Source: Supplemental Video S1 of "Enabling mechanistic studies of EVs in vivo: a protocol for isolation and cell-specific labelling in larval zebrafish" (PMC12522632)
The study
The authors develop a way to isolate extracellular vesicles (EVs) from the heads of zebrafish larvae, and a Gal4/UAS method to label EVs from a chosen cell type in the living animal.

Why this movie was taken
It is a live test of the stable line zic4:Gal4, UAS:mCherry; UAS:CD63-GFP. It shows the optic tectum of an anaesthetised 4-day-old larva, with no drug treatment or oncogene mentioned. Magenta is cytoplasmic mCherry in radial glial progenitor cells. Green is zebrafish CD63 fused to GFP; CD63 is a membrane protein used as an EV marker, but not exclusive to EVs. White is strong overlap. Single merged panel, Airyscan super-resolution confocal, 75 frames about 11 s apart; the printed clock runs from 0:00 to 14:02 (read as min:s). Whether frames are single planes or projections is not stated. Scale bar probably 1 µm, as in the matching figure.

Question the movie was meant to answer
How do the green and magenta signals in and around the radial glial progenitor cell behave over time, and can labelled vesicles be followed?

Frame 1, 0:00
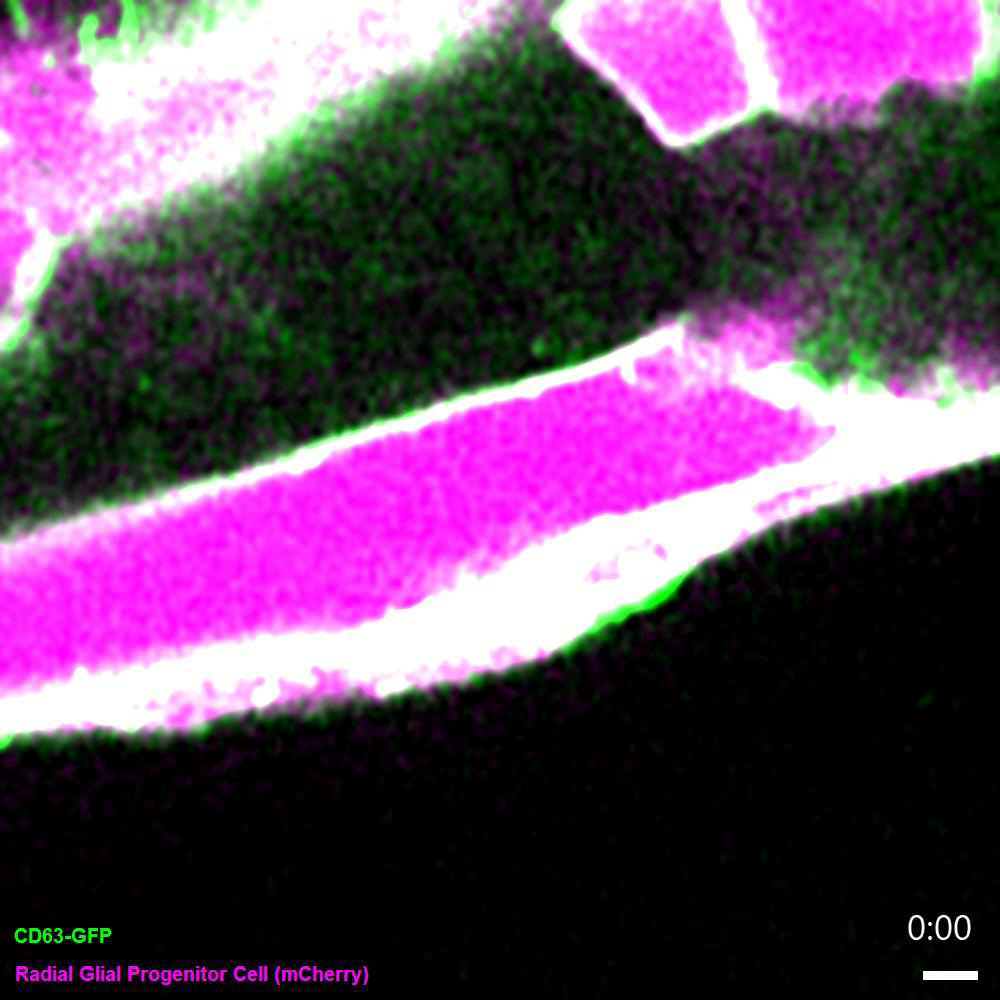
Radial glial progenitors in the tectum act as both stem cells and scaffold: their cell bodies line the tectal ventricle and they send long processes into the superficial neuropil [PMC6707787], contacting many neighbours. Here zic4-driven Gal4 makes them express cytoplasmic mCherry, which fills the cell, and CD63-GFP, a tetraspanin. In HeLa cells CD63 passes through the plasma membrane but settles mainly in late endosomes, and can leave on EVs from either place [PMC8289845]. The experiment asks whether CD63-bearing vesicles can be followed in and around these cells in a living brain.

At the start, an elongated progenitor has an mCherry-rich interior with little CD63, bounded by a thin CD63-rich margin. So much CD63 at the surface and so little inside is not its usual HeLa pattern; overexpression, or an interior that is mostly nucleus, could explain it. mCherry there is at the display ceiling, so cytoplasm and nucleus cannot yet be told apart. Along its opposite side both markers are intense, probably CD63-rich membrane with thin cytoplasm, though saturation hides individual compartments. Neighbouring polygonal cells share CD63-lined borders. The tissue between labelled cells holds only faint, grainy CD63 signal with a few brighter specks; these could be EVs, fine processes or noise, and one frame cannot decide. The nearly signal-free region beyond the thick side may be ventricle or unlabelled tissue.

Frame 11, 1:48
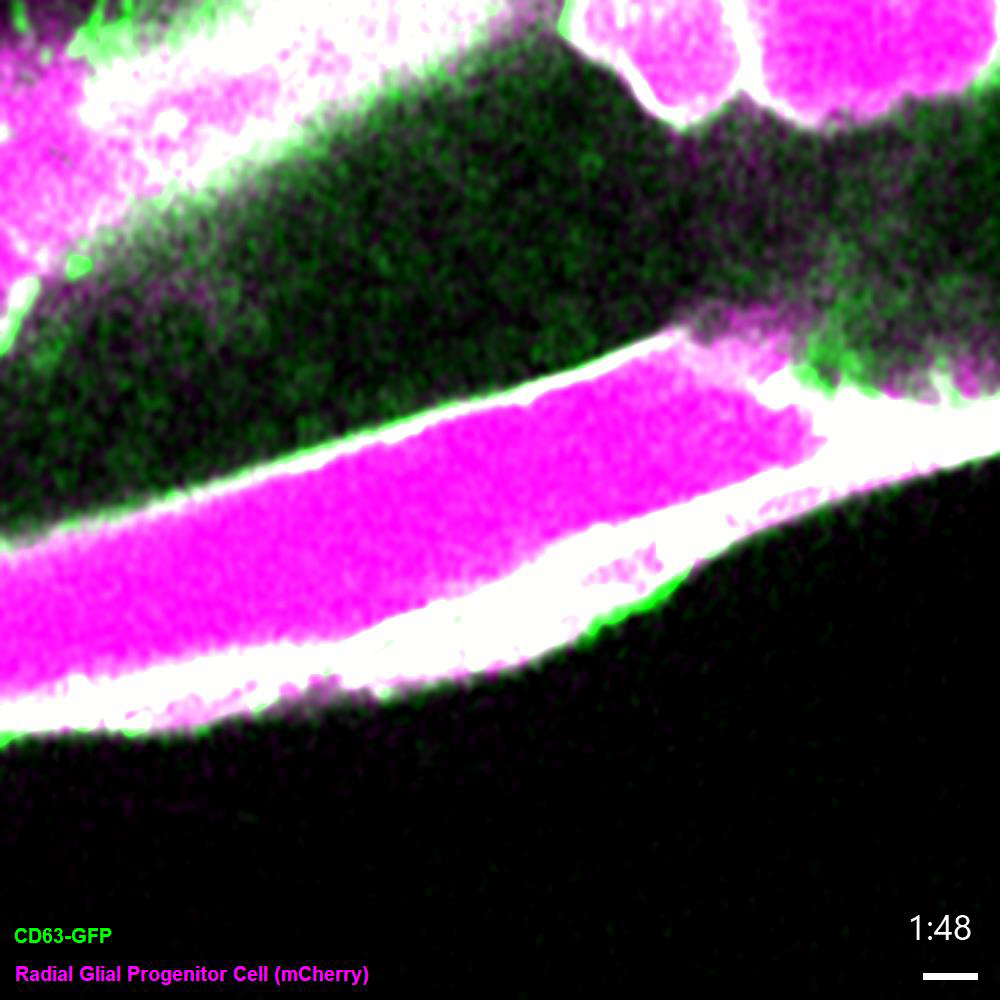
The elongated progenitor holds its shape while its neighbours remodel their surfaces. The adjoining pair of labelled cells change in opposite ways: the smaller cell's tip withdraws by about 0.3 µm, the larger cell's stepped edge fills out and rounds toward the unlabelled tissue, and the shallow notch at their shared CD63-lined border deepens by about 0.3 µm. The change is gradual through the interval. Cortical tension or loosened contact with the tissue could round them this way, though a small local focus shift could contribute, since the smaller cell also gains CD63 overlap.

At another neighbour's corner, the tip of the CD63-rich border swells by 0:54, and the border then withdraws, leaving a CD63-rich, mCherry-poor spot about 0.5 µm across that is separate in this section from 1:16 to 1:48. It still touches the cell, so it could be an endosome, a membrane tip or a vesicle still attached; release is not shown.

In the unlabelled tissue, over a micrometre from any labelled edge, a CD63 speck without mCherry persists in every frame, moving about 0.4 µm, and a fainter one stays nearly in place. A third, brighter speck appears by 1:26. Such persistence argues against noise; they may be EVs or thin processes cut across. The CD63-rich tuft beside the progenitor's tapered end also stays put, suggesting anchored membrane.

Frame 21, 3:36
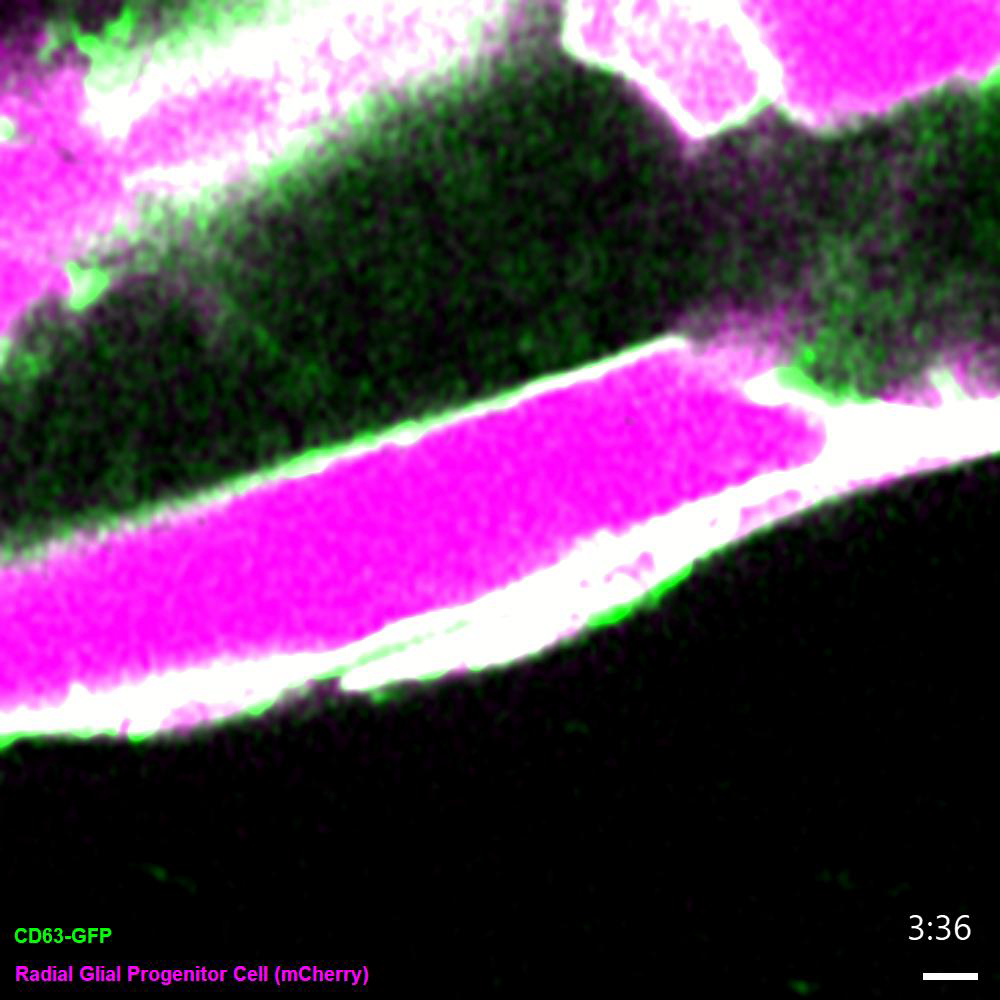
The labelled cells keep reshaping their membranes around a stable progenitor. The CD63-rich spot at the neighbour's corner stays round until about 2:10, stretches by 2:31, then becomes lobed and wedge-like, reaching roughly 0.8 µm by 3:36 while still touching the cell. That growth argues against a single small released vesicle; a membrane protrusion or clustered endosomes is more likely.

The thick band beside the progenitor now splits at a small surface notch: a tapered edge is visible from about 2:10, and by 2:53 a thin CD63-rich line runs inward from it. It is therefore probably at least two overlapping glial processes. The band also thins, from about 2.1 to 1.6 µm at its widest, so the processes may be sliding apart, or a focus shift may be exposing their boundary. Two CD63-rich thickenings become distinct on the progenitor's thin margin by 3:25.

The smaller of the paired cells widens, pushing the shared border about 0.5 µm toward its partner. In unlabelled tissue, a CD63 speck about 0.3 µm across, without mCherry, stays in every frame within about 0.3 µm and is brightest near 2:31. It can be followed, but its arrival from a labelled cell was not seen, so it could be an EV or a fine process. In the nearly signal-free region, faint CD63 specks change position between frames, some streaked at 3:36, and mCherry shows few matching specks. They are probably particles, perhaps vesicles in ventricular fluid, but none can be tracked to a source.

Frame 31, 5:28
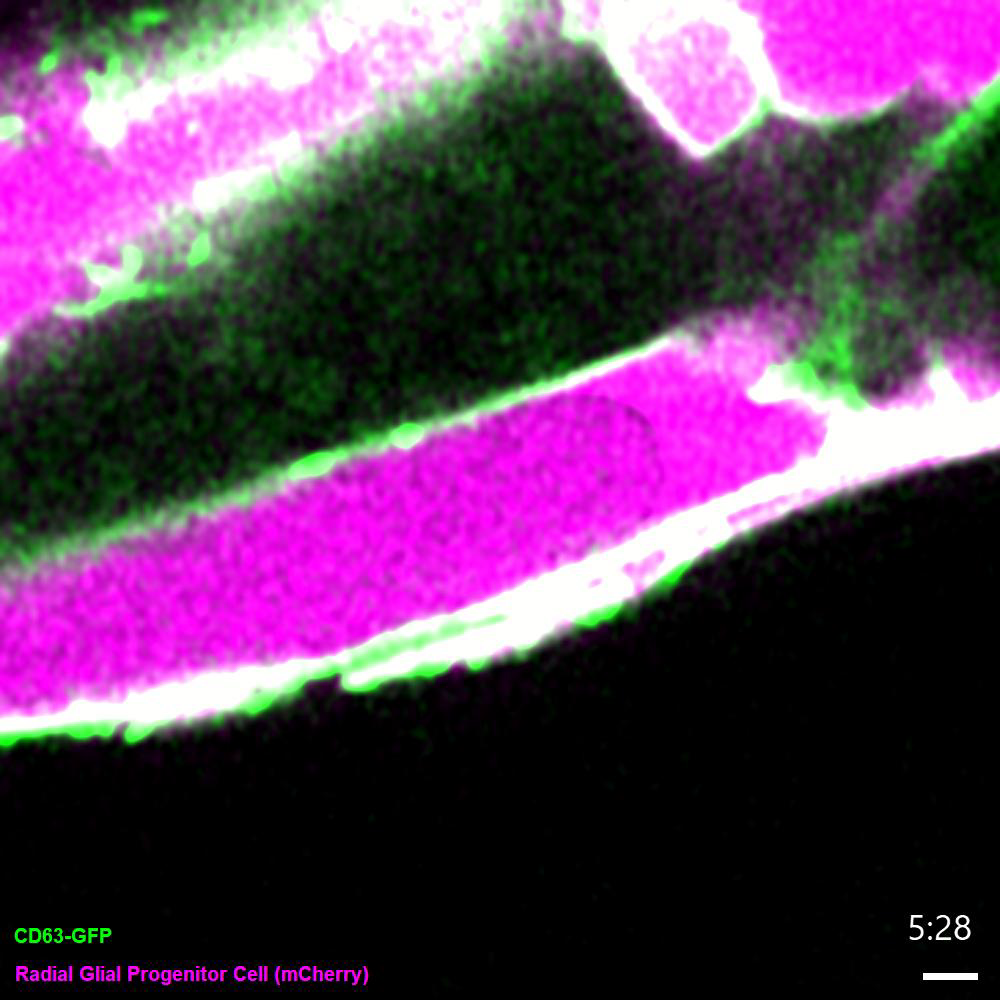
The progenitor's interior now resolves into two compartments. From about 4:53 a curved boundary crosses it near the tapered end, and by 5:28 a dimmer, grainy domain lies behind a smoother, brighter cap. This is probably a long nucleus, which mCherry enters, with cytoplasm beyond its envelope, so most of the "interior" may be nuclear. The boundary appears just as mCherry in that domain falls below the display ceiling, so it was probably hidden before rather than newly formed.

At the neighbour's corner, the CD63-rich wedge forks from about 3:47 and by 4:30 carries prongs and a thin sheet, spanning roughly 2.5 µm by 5:28. That favours a folded or ruffling membrane over clustered endosomes. A separate CD63 spot persists beside it from about 4:41, but its origin is not seen. The two CD63 thickenings on the progenitor's margin stay fixed, suggesting anchored membrane domains.

Meanwhile a strand carrying both markers, probably another glial process, emerges toward the tuft from about 4:30, and the thick band thins further to about 1.3 µm. So many simultaneous changes suggest focal drift, which weakens the earlier reading of growth and sliding. The bright speck in unlabelled tissue fades after about 4:20, perhaps leaving the plane. Specks in the dark region still appear only in single frames, so none can be tracked.

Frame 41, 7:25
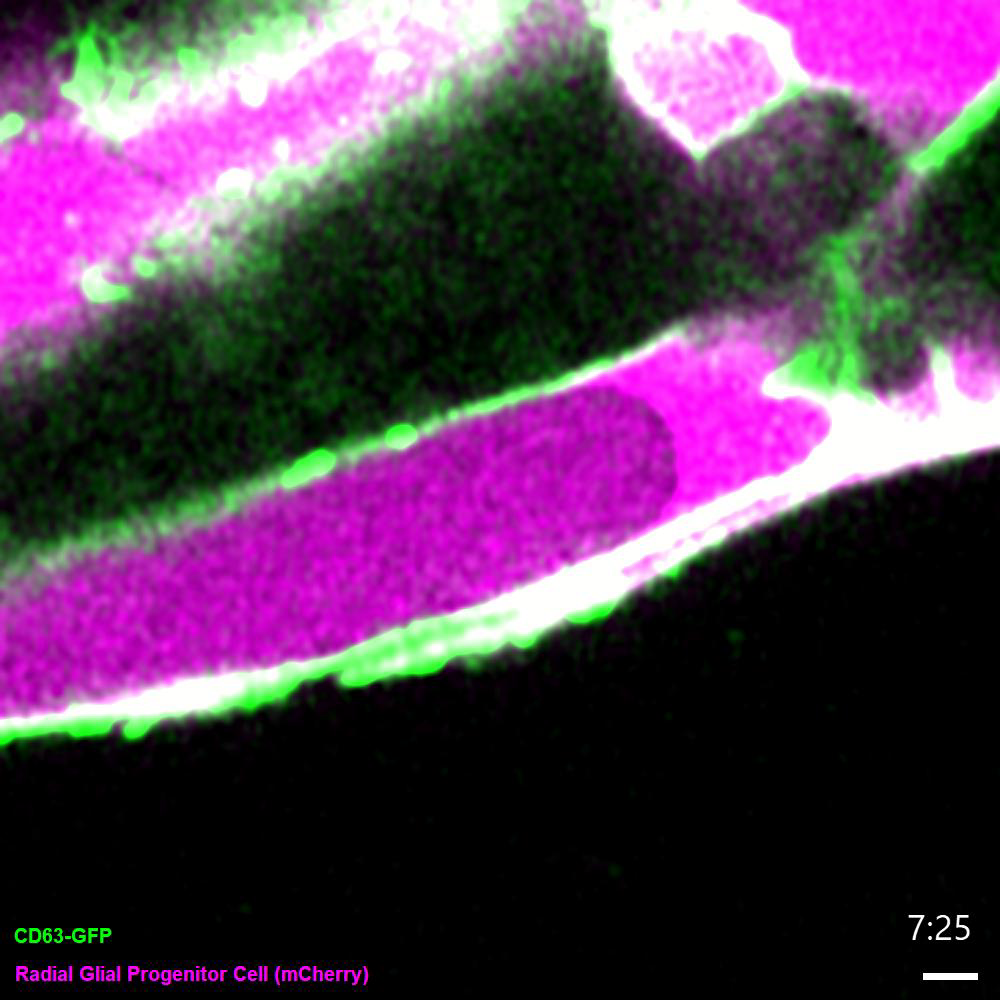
The progenitor's nucleus now stands out clearly. Its mCherry falls smoothly, by about a quarter between 5:05 and 7:25, while the cap still looks bright because it remains at the display ceiling. Bleaching best explains this: mCherry in the thick band falls too, while the weak CD63 signal in the tissue hardly changes. A nucleus holding less mCherry than the cytoplasm would then emerge first. Its rounded end also moves about 0.2 µm into the cap, partly because loss of saturation shifts the visible edge.

At the neighbour's corner, the CD63-rich sheet persists until about 6:27, then becomes a hook and finally a compact, rounded cap beside a small spot. On that cell's other side, a CD63-rich tuft rises about 1.5 µm from 6:27, and an mCherry-poor line starts to cross its interior. A CD63-rich body about 0.5 µm across settles at its hazy margin from 6:50, possibly a large endosome or a fold. Ruffles may be folding on one side and extending on the other, though focal drift could mimic both. The progenitor's two margin thickenings persist, the longer one reshaping briefly at 6:03. Beside its tapered end, a rounded unlabelled profile about 1 µm across becomes outlined by labelled processes.

Brighter, streaked CD63 specks cross the dark region, notably at 6:03 and 7:02. Their streaks slant the same way, favouring particles carried in one direction during the scan over noise, perhaps vesicles in ventricular fluid, but their source and identity remain unknown.

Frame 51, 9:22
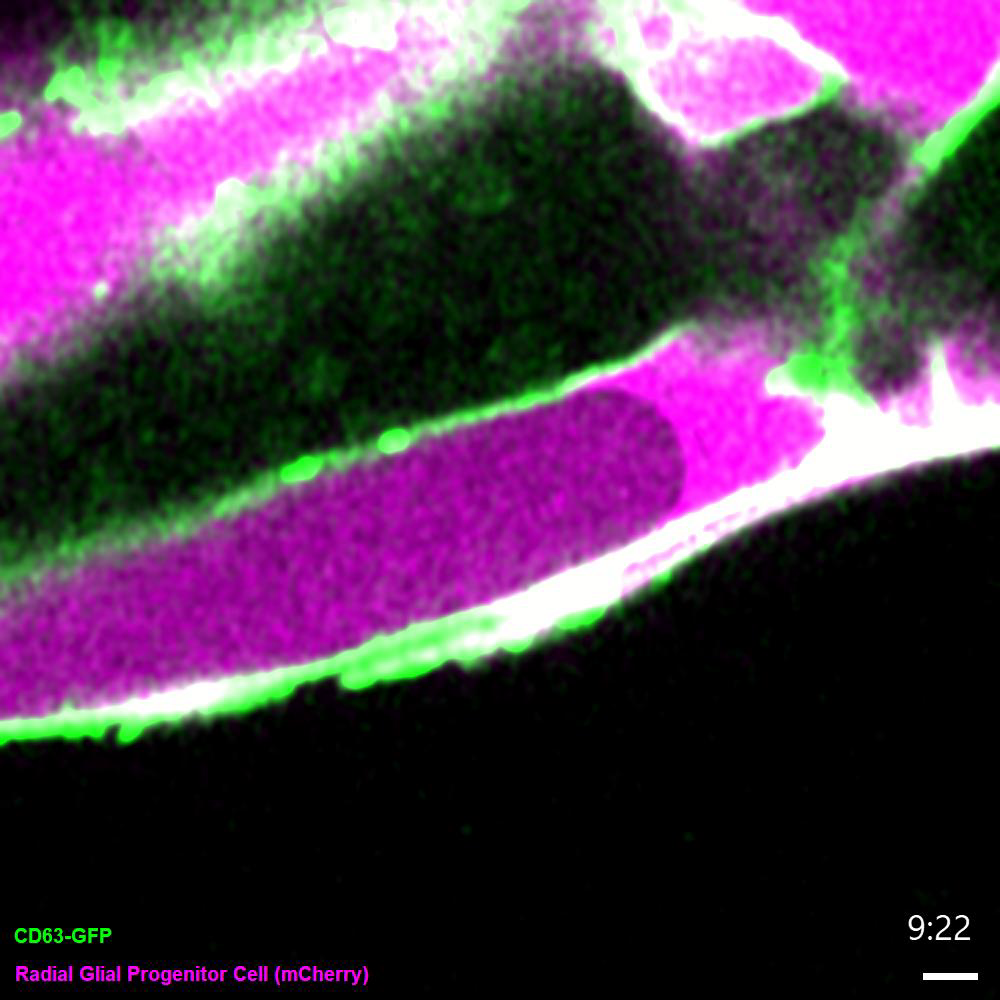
The progenitor stays steady while its neighbours' membranes keep reorganising. Its two CD63 thickenings persist and shift together by only about 0.15 µm, with their spacing unchanged. This supports anchored membrane domains, or endosomes docked beneath the membrane, over drifting vesicles. Its nucleus dims by about another sixth.

At the neighbour's corner, the CD63 cap shrinks to a small spot by 8:01 and the margin becomes a hazy band, while the tuft on that cell's other side flattens. Ruffles may be retracting, but membrane tilting through the focal plane would look similar; the 0.5 µm CD63-rich body on the same margin stays attached. The smaller paired cell's lower edge buckles inward around 8:47–8:59, then smooths by 9:22. A CD63-lined ring with mCherry inside appears at its far edge, more likely a process or membrane fold than an EV-filled endosome.

The unlabelled tissue shows a mosaic of faint rounded profiles roughly 0.7 µm wide. The clearest has held its place since before 3:36 and is faintly raised in both channels. It looks like packed cell processes with out-of-focus signal or autofluorescence rather than CD63 taken up from labelled cells; no transfer is seen. At 9:11 a streaked particle in the dark region carries mCherry as well as CD63. It could be a cytoplasm-bearing vesicle, cell debris or something autofluorescent, and its source is unknown.

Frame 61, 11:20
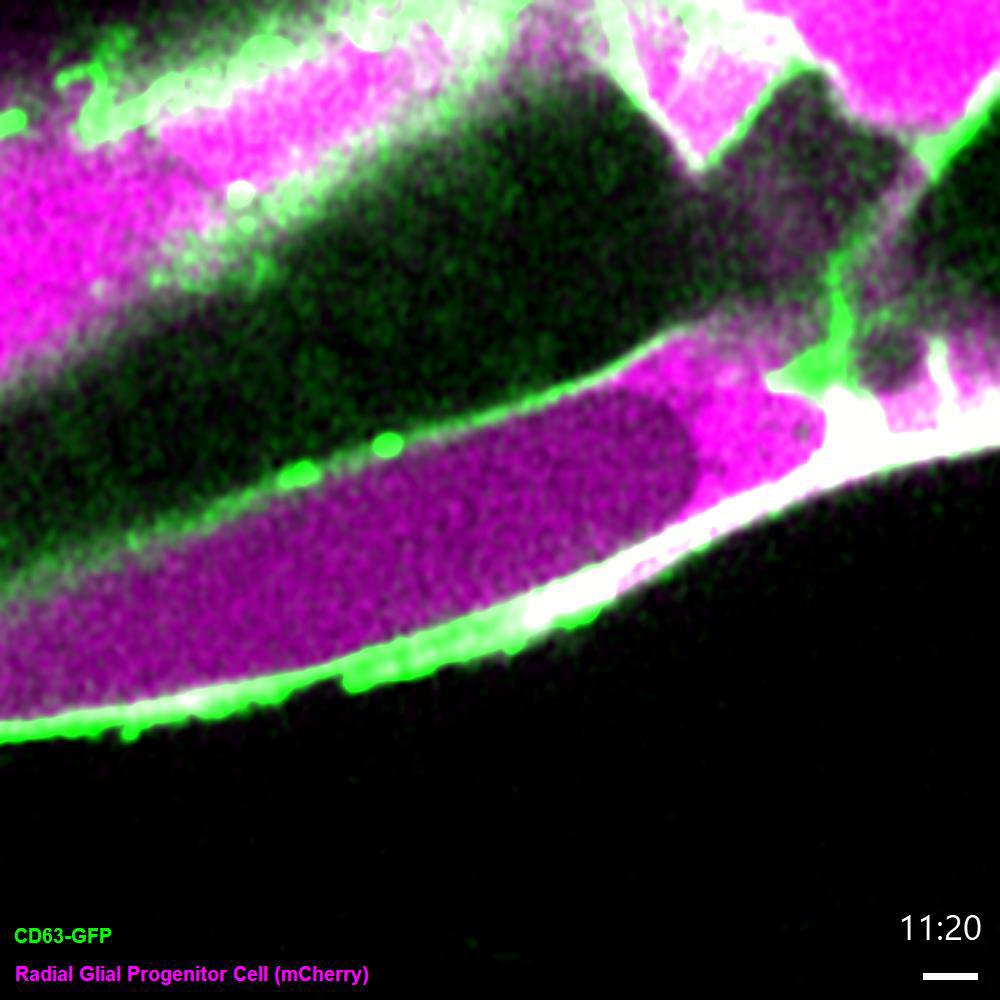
The smaller of the paired cells sharpens from a rounded base into a wedge, its tip advancing about 0.4 µm as the facet facing the adjacent weakly labelled cell becomes steeper. It may be settling into the angle between its neighbours, but a slanted cell crossing a drifting focal plane would look similar. Its CD63-lined ring also opens into a line, favouring a fold over a closed endosome.

The progenitor's nuclear end advances roughly 0.2 µm into the cytoplasmic cap, while the rounder margin thickening shifts slightly the other way. This is not simple sideways drift, though a new optical section could produce it without nuclear migration. At 11:20 an mCherry-poor spot about 0.3 µm across, with faint CD63, appears in the cap: possibly an endosome, but seen only once.

On the far side of the other neighbour, a CD63-rich finger about 1 µm long arches out from 9:46 and stays to 11:20, probably a thin membrane process like a filopodium, or the edge of a ruffle cut by the plane. The 0.5 µm CD63-rich body on that cell's hazy margin remains attached, as it has since 6:50. The faint rounded profiles in the unlabelled tissue keep their places and contrast, as fixed tissue structure would; they give no evidence of CD63 uptake. Several CD63 specks, some streaked, cross the dark region at 10:56, again without a visible source.

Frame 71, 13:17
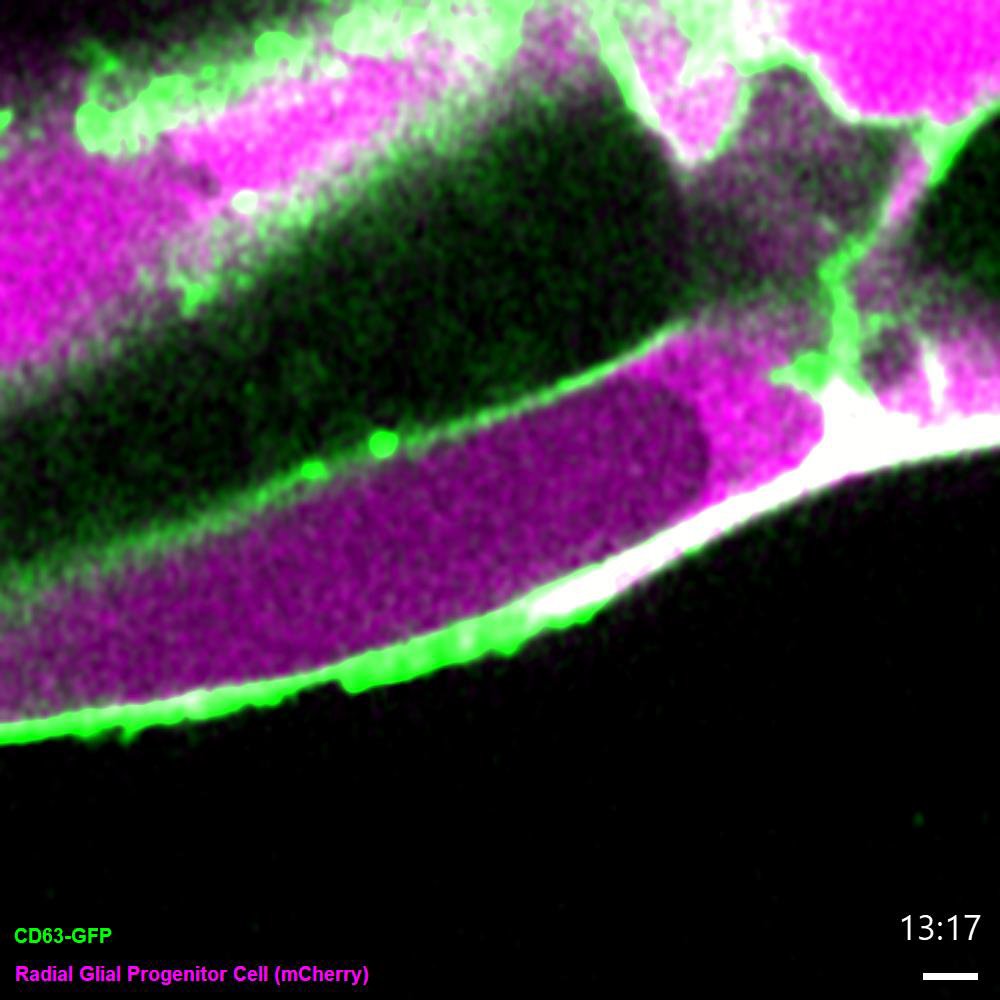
The progenitor's nucleus occupies more of this section, its rounded end advancing about another 0.3 µm into the cytoplasmic cap. From 11:55 the cap dims and turns mottled, possibly organelles excluding mCherry, though it is only now leaving the display ceiling, which would also expose noise. The neighbour's mCherry likewise leaves the ceiling and separates into a dimmer domain and a brighter cap, along the mCherry-poor line seen since about 6:27. Bleaching explains why both boundaries show; a slowly changing optical section explains the nuclear advance better than migration, though neither is proved. The mCherry-poor spot seen at 11:20 is gone by 11:43, so it cannot be called an endosome.

The progenitor's longer margin thickening gradually shortens from its far end, bringing the two centres about 0.3 µm closer. Membrane may be flattening or leaving the plane, but no vesicle detaches.

The wedge-shaped cell blunts and narrows as its facet toward the adjacent weakly labelled cell steepens and bows, mostly by 11:55. The other neighbour's CD63-rich body stays attached, its arched finger is gone by 11:55, and a CD63-rich prong grows from its hazy margin into the unlabelled tissue from about 12:19. In the dark region, bright CD63 specks lie within about 1 µm of the thick band at 11:43 and again, roughly 0.5 µm away, at 11:55. They might be one particle lingering by the wall, but no link to the band is seen.

